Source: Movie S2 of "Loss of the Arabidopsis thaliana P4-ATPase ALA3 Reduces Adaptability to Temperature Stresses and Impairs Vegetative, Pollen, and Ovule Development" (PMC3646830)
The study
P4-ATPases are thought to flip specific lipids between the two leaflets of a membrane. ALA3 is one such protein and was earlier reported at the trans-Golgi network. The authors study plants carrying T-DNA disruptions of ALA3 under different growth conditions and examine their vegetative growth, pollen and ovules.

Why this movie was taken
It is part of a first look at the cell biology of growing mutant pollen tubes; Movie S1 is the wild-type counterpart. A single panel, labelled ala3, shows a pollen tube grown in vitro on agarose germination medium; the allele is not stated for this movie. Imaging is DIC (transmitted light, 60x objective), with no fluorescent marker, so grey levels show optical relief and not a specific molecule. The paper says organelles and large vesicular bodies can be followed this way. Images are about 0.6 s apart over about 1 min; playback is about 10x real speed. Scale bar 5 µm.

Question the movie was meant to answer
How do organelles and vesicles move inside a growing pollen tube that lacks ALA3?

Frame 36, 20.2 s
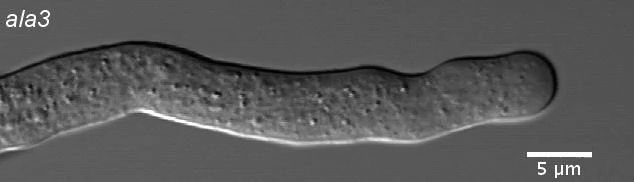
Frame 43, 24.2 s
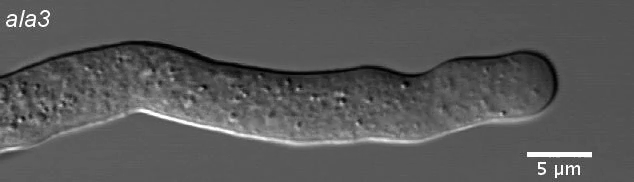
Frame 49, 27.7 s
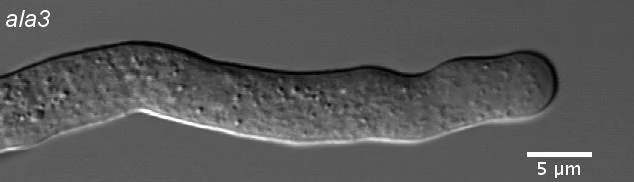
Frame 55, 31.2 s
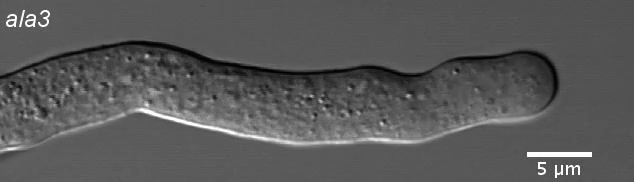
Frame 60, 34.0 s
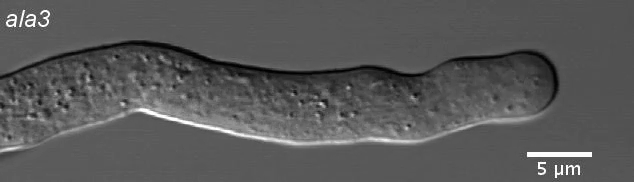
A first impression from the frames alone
Two organelles in succession are held at almost the same cortical spot, suggesting a fixed capture site. One body stops here at about 20 s, stays until about 35 s, then turns into return flow. From about 40 to 51 s, another newly distinct body is held against the same flank, apparently within about half a micrometre of the first position. The notes treat these as separate pauses. Repeated use of one spot beside a kink in the wall instead suggests a local feature such as an actin cable end or crossing, an ER-plasma membrane contact site, or a wall or geometric trap. The turning zone may therefore be set by this landmark rather than by distance from the moving apex. Two events could still coincide by chance, and the second body could be the first one returning.

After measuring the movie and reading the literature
Two organelles lingered near one bend, probably coincidence
In one pollen tube lacking the lipid pump ALA3, two different small organelles each lingered for about 8 to 12 seconds, 0.6 micrometres apart, near the same bend of the wall. With only two events in a generally slow region, chance is the likelier reading and a special capture site is untested.

First, what could not be tested: no actin, ER or contact-site marker was imaged, there is one ala3 tube, and the recurrence test has little power (0.05-0.23). Cause is therefore untested.

In a pollen tube, large organelles move forward along the flanks, turn below the tip and return through the centre. The question was whether two organelles stopping beside a concave neck reveal a fixed capture site.

Two stops are seen, by two different bodies. Body 1 was held over frames 36-50 (20-28 s), then slid almost 1 µm deeper and turned near frame 61. Body 2 crept forward out of focus, sharpened, and was held over frames 70-91 (about 40-52 s); its later fate is unclear. At frames 68-70 body 1 is retreating while body 2 is already near the wall. Drift is about half a pixel.

They did not share one point. The positions differ by 0.63 µm, five to six times either scatter, and each small window was used essentially once.

Stopping is not confined to this place. Leaving both bodies out, forward movement on the outer flank falls from 0.196 µm/s (21 bodies) to 0.036 µm/s (8 bodies) in the stretch just behind the site. Of 44 strong holds, 16 last at least 8 s, and four of the five of at least 11 s lie elsewhere. Close repeats occur at chance frequency at 0.5-0.65 µm.

Some measurements go the other way. Both strong tracks within 0.5 µm of the midpoint were held (2 of 2; 2 of 6 within 1.0 µm). Only 2.2% of outer-flank positions show two holds of at least 8 s within 0.5 µm, although this site was picked after the fact. There is mild clustering at 1 µm (P=0.03, uncorrected), and only one other body was measured exactly at the site.

Wild type gave too few holds to compare. The ala3 apex grew only 0.29 µm/min, so a wall landmark and a fixed distance from the apex cannot be separated.

The source paper reports slow, poorly progressive ala3 movement without positions. Reversal of large organelles where cortical bundles end is established, as is subapical turnaround in root hairs. Membrane-actin anchors exist in pollen tubes; none is shown here.

Inference: independent pauses in a slow turning stretch, about 70%; a neck-scale trap about 1 µm wide, 17%; one submicron capture point, 10%.

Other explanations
1. Trap about 1 µm wide at the neck (geometry or wall). Probability about 0.17. For: 2 of 2 strong tracks within 0.5 µm held; site in the top 2.2% for long repeated holds; mild 1 µm clustering. Against: 4 other holds of at least 11 s lie away from the neck; only 2 of 6 tracks within 1.0 µm were held, though some only grazed the edge. No second kinked ala3 tube.

2. Single submicron capture point (cable end, actin-PM anchor, ER-PM contact). Probability about 0.1. For: two bodies in succession. Against: positions 0.63 µm apart against scatter near 0.1 µm; each small window used once. No marker, so mechanism is untested. A body tethered at different points on its surface could add some offset.

3. Same body returning: excluded, both visible at frames 68-70.

4. Drift, splice or optical blemish: excluded (below 0.01).

5. Wall landmark against distance from the apex: not decidable. The apex advances 0.29 µm/min, about 0.1 µm over the interval between holds.

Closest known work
Nearest: PMC7744591 (opened by passages), pollen-tube actin review. Same: large ARA7 endosomes travel along cortical bundles, reverse at the subapex and return along inner bundles; both bundle sets end there. Body 1's path (1 of 2 bodies) fits. Left as new: only that two bodies paused 0.63 µm apart in one ala3 tube.

PMC3646830 (source, opened). Same: slow, low-progressiveness ala3 movement. Differs: no positions or dwells.

PMC3953408 (opened by passages), root-hair mitochondria. Same: subapical turnaround on F-actin loops, straight cables or no evident bundle. Differs: cell type; no repeated stop sites in the passages read.

PMC12127668 (opened by passages): NET2A puncta proposed to anchor actin cables at the pollen-tube membrane. PMC13680279 (opened by passages): actin-PM contacts at nanodomains under 1 µm. Candidate structures; neither shows held organelles in the passages read.

PMC10346980 (opened by passages): lipid droplets wobble after actin drugs; no sites.

PMC4404812 (opened by passages): ala6/7 tubes lack the disorganised streaming of ala3.

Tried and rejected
First dwell map tracked the bright lower wall as particles; masked and redone.

Second map gave strong recurrence in both genotypes (ala3 258 against 166 pairs, WT 66 against 27). I judged it inflated by weak texture and by one interrupted track counting twice, and did not use it. With strong bodies, different tracks and a gap of at least 8 frames it was not significant; a check used at least 5 frames.

The tracker finds both target bodies (frames 36-50, 70-91), but the pair lies just beyond 0.6 µm, so 0.5, 0.65, 0.8 and 1.0 µm were also tried: P = 0.34, 0.25, 0.055, 0.028, uncorrected, with power 0.12-0.23 (x>200).

My first evidence for a slow front at x 400-440 and for an occupancy edge there relied largely on the two bodies themselves. Leaving them out, the slow zone stands at x 320-400 only, so the edge claim is withdrawn.

Step correlation with neighbours was weak and mixed (-0.16 to 0.32 at about 1.5 µm): no gel-patch claim.

Windows (0.7 µm) with two or more holds of at least 7 s: 2 of 114 on the flank at x 200-430, neither at this spot.

The ala3/WT dwell difference is one tube each with different contrast, so it is no genotype result.

